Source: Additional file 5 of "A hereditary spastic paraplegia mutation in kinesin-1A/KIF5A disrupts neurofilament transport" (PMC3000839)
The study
The authors use live fluorescence imaging of cultured mouse cortical neurons to test whether N256S, a kinesin-1A (KIF5A) mutation that causes the hereditary spastic paraplegia SPG10, affects neurofilament transport along axons. Kinesin-1A is thought to be an anterograde motor for neurofilaments.

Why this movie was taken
It is an example from the over-expression control, a neuron co-transfected with GFP-tagged neurofilament protein M (GFP-NFM) and wild-type kinesin-1A, not the mutant. GFP-NFM, the only signal (greyscale), incorporates into all neurofilaments; the kinesin is not visible. The field shows one axon at a gap, a stretch where the neurofilament array is discontinuous. Single panel, widefield epifluorescence, 100x objective, neurons 8 to 12 days in culture. Proximal (cell body side) is left, distal is right. One-second exposures every 4 s; playback is 40 times real time. Field width 67 µm (about 0.13 µm per pixel). No clock or scale bar is evident; focus was occasionally adjusted by hand. Recordings were 15 min, but this file's 181 frames would cover about 12 min, so it may be an excerpt.

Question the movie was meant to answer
With extra wild-type kinesin-1A, do neurofilaments move in the gap, and if so, in which direction and how?

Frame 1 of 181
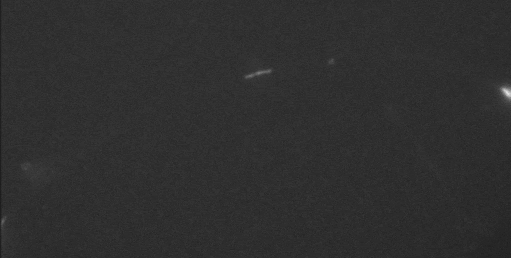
The axon here is a cable of microtubules and neurofilaments, but we see only the neurofilaments, because GFP-NFM co-assembles along their length; microtubules, membrane and the extra wild-type kinesin-1A are all dark. Neurofilaments are made mainly in the cell body and, from earlier work, travel along microtubules as assembled polymers, in fast bouts separated by long pauses. Axonal microtubules point their plus ends distally, so kinesin-1 should carry filaments away from the cell body, while dynein is thought to drive the return trips. The gap matters because in a packed array single filaments cannot be told apart, whereas here one can be followed alone. This control asks whether filaments still move, and which way, when wild-type motor is in excess, the baseline for judging N256S.

At the start the gap is nearly empty. One straight neurofilament, about 3.5 µm long, lies near its middle, probably aligned with the local axon, with a small faint spot about 8 µm distal to it. Much brighter GFP-NFM at the distal edge could be the end of the denser array beyond the gap or separate filaments passing the edge, and a short faint segment at the proximal edge may be another filament. A single frame cannot say whether the central filament is running or paused.

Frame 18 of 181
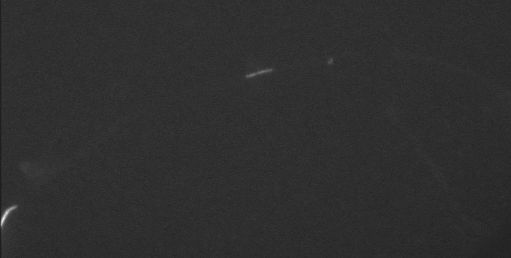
A neurofilament is now entering the gap from the cell-body side, the first clear anterograde movement. The proximal edge was empty until a bright, curved filament appeared in the last 8 s, with more than 3 µm already in view. That means an average of at least 0.4 µm/s, far too fast for subunit exchange or growth in place, so a motor is probably pulling the polymer along microtubules. Kinesin-1A is the likely candidate, though the movie cannot say whether it is the added or endogenous motor. The curve probably follows a bend in the axon.

The central filament stayed in place to within about 0.1 µm over about 68 s, so it is paused while a neighbour runs: extra kinesin does not keep every filament moving.

The bright distal signal vanished within 8 s, slid back into view for about 24 s and went again, while the central filament stayed in focus. It is therefore probably one or more mobile filaments at the edge rather than the fixed end of an array. The first faint proximal segment also left, probably retrogradely.

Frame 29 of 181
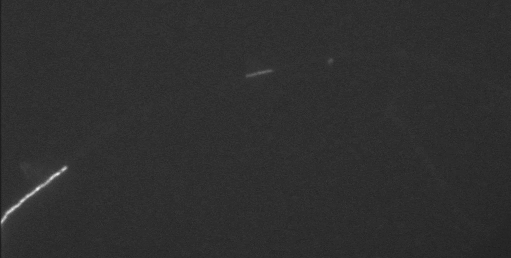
The entering neurofilament advances in bursts, consistent with repeated motor engagement and stalling. Its leading end barely advanced for about 20 s and slipped slightly back, then ran about 5 µm in 8 s, the second half at about 0.8 µm/s. It retreated about 0.9 µm, hardly moved for the next 8 s, and then ran about 4.4 µm in the last 4 s (1.1 µm/s). The net gain is about 8.5 µm anterograde in 44 s. These are the fast bouts and pauses known for slow axonal transport. The backward steps may reflect dynein pulling against kinesin-1, or elastic recoil after motors let go; the filament is kinked during the pause and straighter after each run, which fits slack being drawn out by pulling near the front.

At least 11 µm is now in view with no trailing end, so it is a long polymer, or possibly several travelling together, which could explain its greater GFP-NFM brightness. The central filament and the small spot distal to it stay put, so pausing continues beside active transport.

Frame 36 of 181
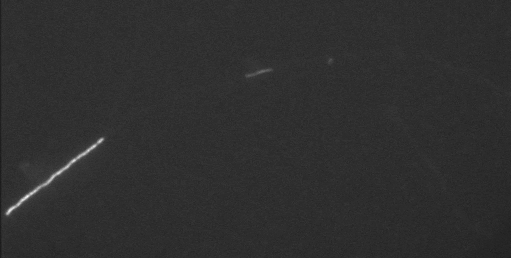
The long neurofilament has now moved wholly into the gap. Both of its ends are visible, about 16 µm apart, and the trailing end has left the proximal edge behind. This settles the mechanism: assembled polymer is being carried anterograde, not lengthening at its tip. Uniform brightness and clean ends fit one filament, though a tightly aligned pair cannot be excluded.

Transport remains stop-and-go. The front gained about 6 µm in 28 s, nearly all in two runs: about 3.2 µm in 4 s (0.8 µm/s), then, after a 12 s stall in which it slipped back about 0.9 µm, another 3.2 µm in 4 s. That speed suits a fast motor slowed on average by pausing.

During stalls the filament kinks just behind its front, then straightens, most completely in the last run, so part of the slip back may be the front buckling rather than the whole polymer moving. Motors are therefore probably attached at several points, so rear ones can push a stalled front into a buckle, besides the front pulling I proposed. The central filament stays paused.

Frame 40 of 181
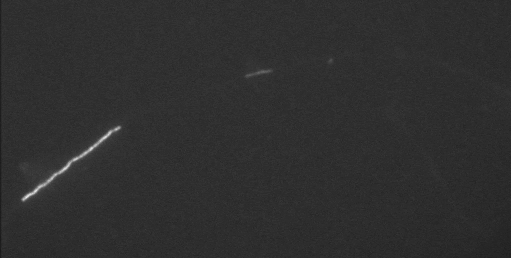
The long neurofilament keeps moving anterograde as an intact polymer, but more slowly: both ends advance about 2.7 µm in 16 s (0.17 µm/s) while their separation stays near 16 µm. It again moves in steps, about 0.7 µm, then roughly 0.5 µm, then nothing for 4 s, then about 1.4 µm in the last 4 s (0.36 µm/s). Front and rear stop and restart together to within the 4 s sampling, so motor force is probably being shared along a nearly taut filament, with no slip backward this time.

Two shallow bends along the shaft hold their positions in the axon while the filament slides past them. They therefore probably reflect the path of the microtubule tracks or obstacles beside them; my buckling explanation should not be extended to every bend. The leading tip now turns toward the central filament, probably following the axon's curve. That filament and the distal spot remain paused.

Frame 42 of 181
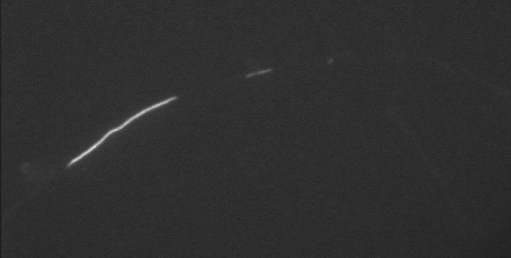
The long neurofilament has shifted into its fastest run so far, as if most of its motors are now pulling distally with little opposing drag. It moves about 1.7 µm in the first 4 s (0.4 µm/s), then about 6 µm in the next 4 s (roughly 1.5 µm/s), with no backward slip. Purified kinesin-1 usually walks at 0.5 to 1 µm/s, but fast cargoes in axons reach such speeds, so the run fits fast transport without identifying the motor.

Front and rear accelerate together, and the many small kinks seen at the slower pace disappear. Motion during the 1 s exposure fades both ends and could hide kinks, but the end-to-end length, taken at the middle of each faded end, still rises slightly, by about 0.4 µm (under 3%), so a little slack may be pulled out as well. One bend persists at the same point in the axon as the filament slides through it, supporting a feature of the track there. The central filament and distal spot remain paused.

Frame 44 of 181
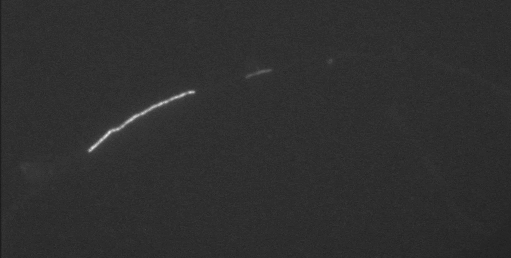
The long neurofilament is dropping out of its fast anterograde run, probably because fewer motors now pull productively or because drag has risen. It covers about 2.4 µm in the first 4 s (0.6 µm/s), then only about 0.6 µm in the next 4 s (0.15 µm/s), without reversing. Front and rear slow together, so the filament still behaves as one mechanically coupled cargo.

Its faded ends sharpen as it slows, and its length settles back by about 0.2 µm toward 16 µm. Fine kinks and uneven GFP-NFM signal along the shaft are visible again; blur may have hidden them during the run, although the small shortening fits some slack returning when pulling eases.

The sharp bend stays at the same place in the axon while the rear end approaches to within about 4 µm, strengthening the case for a fixed kink in the track or an obstacle. The central filament, about 7 µm ahead, and the distal spot remain paused.

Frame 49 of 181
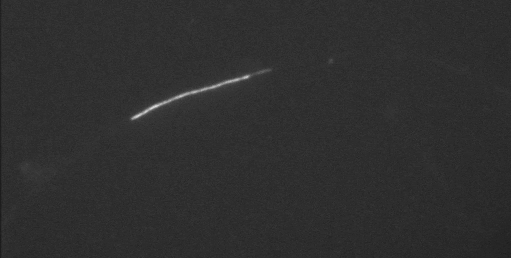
The long neurofilament pauses, slips back, then launches a new anterograde run that brings its front to the central filament. Both ends stand still for 4 s and retreat together by about 0.5 µm in the next 4 s, so the whole polymer was displaced rather than only a slack front recoiling; brief dynein pulling or release of tension could do this. The filament then accelerates, covering about 1 µm, 2.4 µm and 4.6 µm in successive 4 s steps (up to 1.1 µm/s), as would follow if more anterograde motors engaged or opposition fell away.

The sharp bend stays in place as the filament slides through it in both directions, and the filament is nearly straight once its rear clears that spot, strong support for a feature of the track.

The front now meets or slightly overlaps the paused filament's proximal end, which has not been pushed. Their alignment suggests a shared path; contact or end-to-end joining cannot be resolved.

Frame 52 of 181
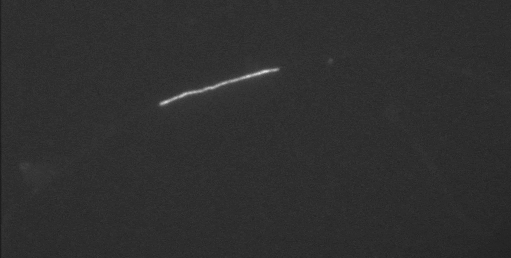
The long neurofilament keeps sliding anterograde and passes alongside the paused central filament, so the paused polymer is not blocking the route. Its front first covers the short filament, whose distal end has not moved, then emerges about 1 µm beyond it. The moving filament stays about 16 µm long, which argues against end-to-end joining. Pushing should have driven the dimmer filament ahead of the front, and it did not. The GFP-NFM signal is somewhat brighter just behind the tip, probably where the two overlap, though only the rear passing by will show whether the short filament has stayed put.

The run has slowed to about 4 µm in 12 s (0.33 µm/s) with no reversal, so motors are still engaged, perhaps fewer of them or against more drag. Small kinks reappear along the shaft, and the clearest bend keeps its place in the axon while the filament slides through, again fitting a bend in the track. The distal spot stays still.

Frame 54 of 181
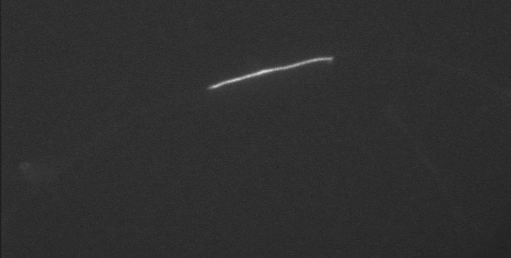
The long neurofilament bursts back into fast anterograde transport while overlapping its paused neighbour, so the overlap imposes no lasting brake. It covers about 1.2 µm in the first 4 s (0.3 µm/s), then about 5.6 µm in the next 4 s (1.4 µm/s), close to its fastest run. Both ends jump together and the length stays near 16 to 17 µm, so one polymer is being moved as a whole. Such a switch probably means more anterograde motors pulling or a restraint giving way.

The brighter GFP-NFM patch, just behind the front before, keeps its place in the axon while about 7 µm of filament slides through. This supports a stationary overlap with the short filament rather than a feature carried by the moving one, though the rear has yet to pass it.

The proximal bend also held its position until the rear cleared it, again fitting the track's path. The front now reaches the distal spot, which cannot be told apart from the tip.

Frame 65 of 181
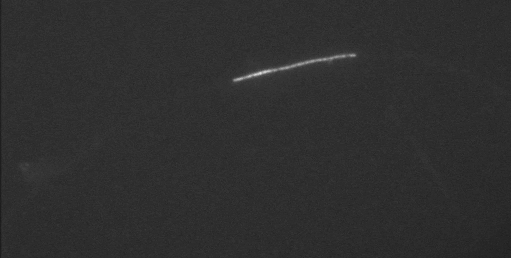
The long neurofilament has dropped from fast transport back into stop-and-go, probably because its motors lose grip or meet opposition. It finishes the run with just under 1 µm in 8 s, stalls for about 20 s, its longest pause since it fully entered the gap, then moves about 1.8 µm in 8 s (0.2 µm/s) and roughly 0.6 µm in the next 8 s. The net gain is near 3 µm in 44 s (0.07 µm/s), still anterograde, and the length stays about 16 µm.

While stalled, the shaft is finely kinked and its rear end bent; both largely straighten on restart, as expected if renewed pulling removes slack.

The front has passed the distal spot by about 3 µm. That spot again shows as a separate faint point beside the shaft, in the same place, so it is neither carried along nor an obstruction. The brighter patch also stays put as the rear nears it, further supporting overlap with the paused short filament.

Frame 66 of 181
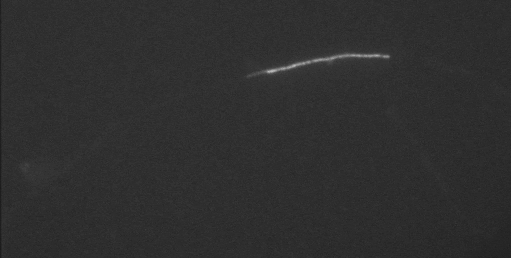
The long neurofilament snaps from slow stepping back into a fast anterograde run, probably as more of its motors pull together or a restraint lets go. Front and rear both advance about 4.4 µm in 4 s (1.1 µm/s) and the length stays at 16 µm, so the polymer again moves as one unit. Its leading part now curves past a gentle bend, probably following the axon.

As its rear slides off, about 2.6 µm of a much dimmer filament is uncovered behind it, where the proximal part of the brighter patch lay. Adding the bright overlap that remains, about 1.3 µm, gives close to the short filament's original 3.6 µm. This is the test set up earlier: the paused filament appears to have stayed in place, neither pushed nor joined, while its neighbour ran over it. Both share the same stretch of axon, so pausing probably reflects each filament's own motor engagement, not the local supply of kinesin. The distal spot also stays put.

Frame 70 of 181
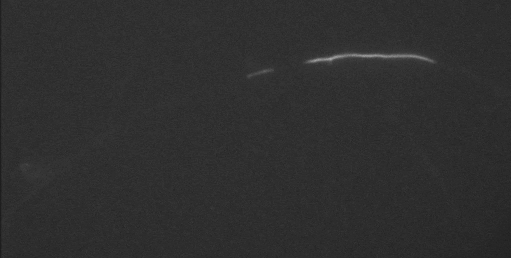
The long neurofilament has now cleared its paused neighbour completely, which settles the earlier question: the short filament was neither pushed, joined nor carried. It is exposed from end to end in its original position at its original length of about 3.6 µm, with more than 4 µm of empty axon ahead of it. A paused filament and a running one can therefore use the same stretch independently.

The long polymer keeps stepping anterograde, about 1.7 µm in 4 s and then 0.6 µm. It stalls for 4 s and restarts with roughly 3 µm in the last 4 s (about 0.8 µm/s), probably as motors re-engage. Both ends stop and restart together; the small apparent lengthening and smoother GFP-NFM signal in the last step fit motion blur.

A small bend beside the distal spot stays fixed as the filament slides through, so the path probably detours around that structure. The front now curves distally, probably along the axon.

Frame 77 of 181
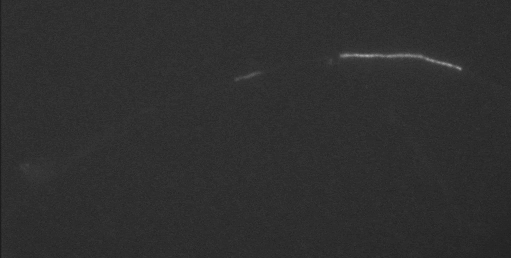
The short neurofilament ends a pause of about 5 min by moving retrogradely, the first clear departure of this paused polymer toward the cell body. It holds still for most of the interval, then shifts about 1.4 µm in the last 8 s (0.17 µm/s), ends together and length unchanged. It was therefore still mobile, not permanently anchored, and dynein has probably engaged. Over the same 8 s the long filament advances and the distal spot stays put, so drift or axon stretching cannot explain opposite movements; direction is set filament by filament even with excess kinesin-1A.

The long polymer itself reverses: after finishing its run it retreats about 1.6 µm over 8 s (0.2 µm/s), holds for 4 s, then regains about 2 µm, ending at 0.4 µm/s. Both ends retrace the same bends, and the rear re-covers, then uncovers, the distal spot. Such a sustained retreat of the whole polymer fits brief dynein pulling better than elastic recoil, though motors are unseen. Net movement remains anterograde.

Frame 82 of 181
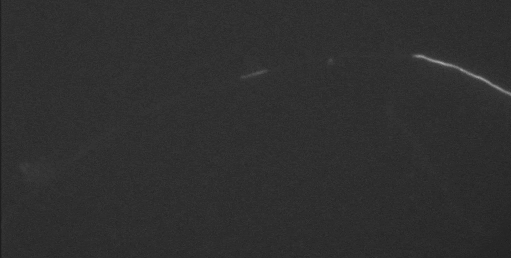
The short neurofilament now reverses back to anterograde, so its retrograde excursion was a brief change of direction rather than a committed return to the cell body. It jitters by about 0.3 µm, then gains roughly 0.8 µm in the last 4 s (0.2 µm/s), recovering rather more than half of what it lost while the distal spot stays put. One polymer can therefore travel both ways, probably as kinesin and dynein alternate in control; such reversals are known in cultured neurons (PMC9410771).

The long neurofilament first creeps and stalls for about 12 s (under 1 µm in all), then launches a strong anterograde run, its rear advancing about 3.4 µm and then 5.5 µm in successive 4 s steps (0.9, then 1.4 µm/s). Its beaded, finely kinked shaft turns smooth as it accelerates, though motion blur contributes. The rear has reached the fixed bend that the shaft slid through, again consistent with a curved track. Its front has passed beyond the field, so length can no longer be checked.

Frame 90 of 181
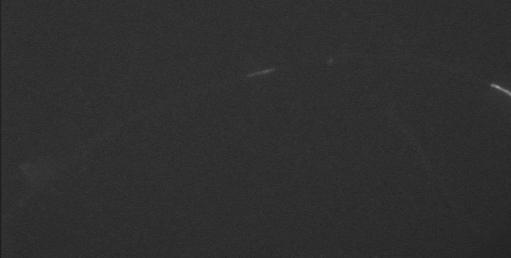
The long neurofilament is leaving this stretch of axon at its distal end, still moving in bursts. Its rear advances about 11 µm in 32 s (0.34 µm/s): slowly at first, about 0.6 µm in 4 s and then 2 µm in 8 s, then another 1.2 µm in 4 s. It stalls for 4 s before running again at 0.6 to 0.7 µm/s, without reversing. Only about 3 µm remains in view. Fine kinks at slow moments fade and return, and the rear follows the path the shaft took, so one track probably guided it throughout.

The short neurofilament gains about 0.8 µm more anterogradely in the first 12 s, then rests for about 20 s while its neighbour speeds away and the distal spot stays put. It has now regained roughly everything lost in its retrograde excursion. Alternating motors could do this, but a return close to the old pausing site also fits an elastic tether, so my kinesin-dynein explanation is less secure.

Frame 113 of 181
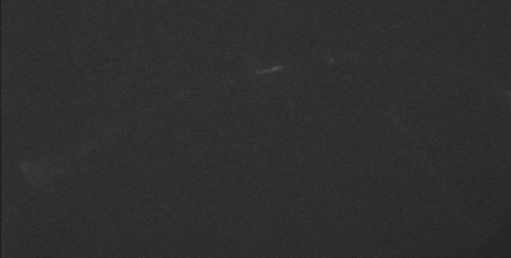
The long neurofilament has completed its anterograde passage: the last 3 µm leaves distally within 8 s, and it has not returned more than a minute later. The gap is again nearly empty, so even with excess kinesin-1A traffic here is sparse. A faint GFP-NFM signal at the proximal edge, lasting about 12 s, did not develop into a visible crossing, and the distal edge twice shows a dim signal, far weaker than the departed filament, perhaps from filaments just outside the field.

The short neurofilament keeps moving under its own control. It advances about 1.6 µm anterograde in 32 s, half of that in a single 4 s step (0.2 µm/s), then slips back roughly 0.4 µm and settles, while the distal spot stays put. Its length is essentially unchanged, so the whole polymer moved. It now rests about 1.5 µm beyond its old pausing site, which weakens the elastic tether I raised, since a simple tether should not carry it past its rest position. Intermittent kinesin pulling, with slow slippage or weak dynein opposition during pauses, is more likely, though no motor is seen.

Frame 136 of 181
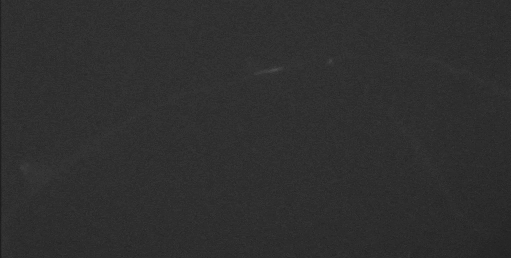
The short neurofilament has gone back into a sustained pause: over about 92 s both ends stay in place to within roughly 0.2 µm, as does the distal spot. Its motors are probably disengaged, inactive or balanced, since it moved both ways earlier. The hold about 1.5 µm beyond its old site further weakens the elastic tether idea, which predicts a gradual return. Pausing for minutes between short movements, even with excess wild-type kinesin-1A, fits the known intermittent behaviour that makes average transport slow.

No other neurofilament of comparable brightness crosses the gap. A much dimmer speck, barely above background, creeps about 1.4 µm distally toward the short filament in roughly 50 s; it may be a very short or lightly labelled polymer or a vesicle, and cannot be identified. A faint signal at the distal edge at the start is soon gone, perhaps the end of a filament just outside the field.

The axon itself shows as a very faint line through the short filament and past the distal spot, probably from unassembled GFP-NFM or autofluorescence. The axon therefore appears continuous where neurofilaments are missing. A second faint line runs obliquely distally but never reaches the axon, so it is more likely a neighbouring process than a branch.

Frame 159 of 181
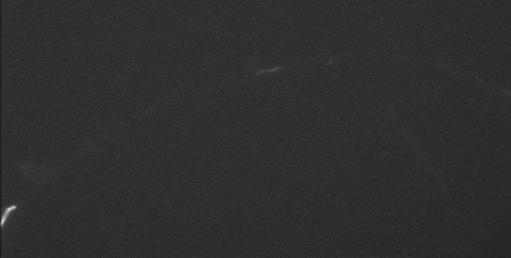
A second bright neurofilament is entering the gap from the cell-body side, about 9 min after the long one, so anterograde delivery continues but stays sparse even with excess wild-type kinesin-1A. The proximal edge is empty for about 70 s. Then about 1.5 µm of filament appears within 4 s (at least about 0.4 µm/s), and its front gains roughly another 1.7 µm in the next 16 s (about 0.1 µm/s on average). A fast entry followed by a slower advance suits polymer transport in bouts with slow steps or brief pauses, probably driven by a kinesin. Its trailing end is still out of view, so its length is unknown and growth at the tip cannot be formally excluded here.

The front bends sharply as it enters. The long filament bent at the same place, so this is probably a bend in the track, though a stalled, buckled tip could look the same.

The short filament stays paused, flexing slightly without net movement, and the distal spot also holds. Its pause therefore continues while a neighbour moves in the same axon, again pointing to control of each filament separately.

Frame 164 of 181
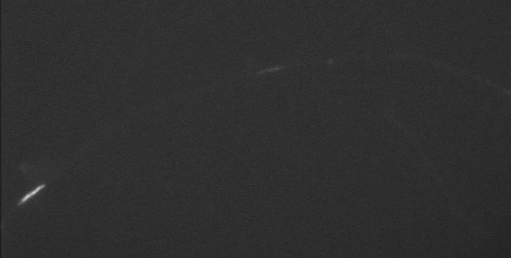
The second neurofilament now moves wholly into the gap as a short, intact polymer about 3.5 µm long. Both ends are visible and its trailing end has left the proximal edge, so the tip growth I could not exclude is ruled out: motors are carrying assembled filament anterograde.

Its transport is again stop-and-go. It stays still for 4 s, jumps about 2 µm in the next 4 s (0.5 µm/s), creeps roughly 0.4 to 0.5 µm in each of two steps, then speeds up again, its front gaining about 1.7 µm in the last 4 s. The apparent lengthening to about 4.2 µm comes with a faded rear end, so it is probably motion blur plus straightening. Even a short polymer therefore shows intermittent runs, probably as kinesins engage and release.

The sharp bend disappears once the filament clears the entry point, which favours a bend in the track, although release of a buckled tip remains possible. The resident short filament and distal spot stay paused.

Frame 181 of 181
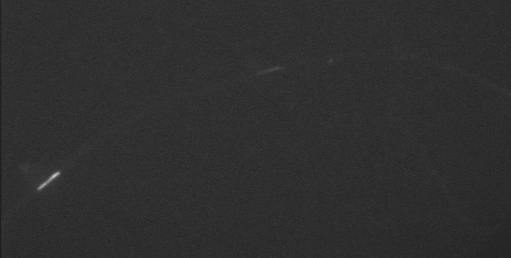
The second neurofilament has dropped into slow, halting anterograde transport, so its fast entry was only a brief bout. Both ends gain about 2.5 to 3 µm in 68 s (about 0.04 µm/s). They creep roughly 0.6 µm in 24 s, step about 1 µm in 12 s, stop with perhaps a 0.2 µm slip back, then advance about 1.1 µm in the last 24 s. Its length returns to about 3.6 µm and stays there, supporting motion blur for the earlier 4.2 µm. Motors are probably engaging only briefly, or pulling against drag.

The short filament and distal spot stay put. Faint signals at both edges come and go, perhaps filaments just outside the field.

With extra wild-type kinesin-1A, then, neurofilaments do move in this gap as intact polymers: sparsely, mostly anterograde, with brief reversals and long pauses. One axon cannot show whether the added motor changed anything, but it offers an example against which N256S can be compared.

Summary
Neurofilaments are probably carried along axonal microtubules by motors, in runs separated by pauses; GFP-NFM shows the polymers, while microtubules and motors stay dark. At the start, one short filament, about 3.5 µm long, sat paused in a nearly empty gap. A filament about 16 µm long began entering from the cell-body side at about 64 s and was fully inside by 140 s. It moved distally in bursts of up to about 1.5 µm/s, with stalls and brief reversals, and kept its length, so assembled polymer was moving. Between about 190 and 265 s it slid past the short filament without displacing it, and its last end left by about 364 s. The short filament moved retrogradely near 300 s, turned anterograde, then paused again by about 450 s, finally about 1.5 µm distal to its start. A second short filament began entering at about 616 s and was crawling anterogradely at 720 s.

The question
Yes, neurofilaments move with wild-type kinesin-1A over-expressed. Two filaments entered anterogradely: the long one crossed the whole gap (frames 17–92), and the second only began its passage (frames 155–181). Movement was intermittent and mostly anterograde. The long filament reversed briefly (most clearly by 1.6 µm in frames 72–74), and the short one moved retrogradely and then recovered (frames 75–90). Intact length with both ends moving (frames 36–81, 161–181) shows polymer transport. This answers direction and manner clearly for one axon. It does not show which motor acted, whether the extra kinesin changed anything, or how N256S compares. The study's example without added kinesin also shows a filament crossing its gap in stop-and-go runs, and its N256S example shows none entering, but one axon each cannot settle the comparison; that needs many axons and matched controls.

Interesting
1. The long filament overtook a paused one without pushing it (frames 49–67), and later the two moved in opposite directions (frames 75–77). Movement state may be set by each filament's own motors or tracks. The overtaking is certain, the cause is not. Two-colour imaging of motors or microtubules with neurofilaments could test it.

2. Fine kinks appeared in the long filament during slow phases and smoothed in runs. Its end-to-end length also tended to be greater at speed, but only by 1 to 3%. This may mean force acts at several points along the polymer and pulls out a little slack. I am moderately unsure, because motion blur also hides kinks. Millisecond exposures, with partial motor inhibition, would help.

3. The short filament faded to roughly a third of its starting brightness by 720 s, with no sign of recovery. This fits photobleaching with little replacement of GFP-NFM subunits over 12 min, though focus drift could contribute. It was already less than half as bright as the long filament at the start, whereas both newcomers, 9 min apart, arrived about equally bright. It may have bleached in the field before recording, or carried less GFP-NFM. Bleaching part of a single paused filament and following its recovery would test subunit exchange.

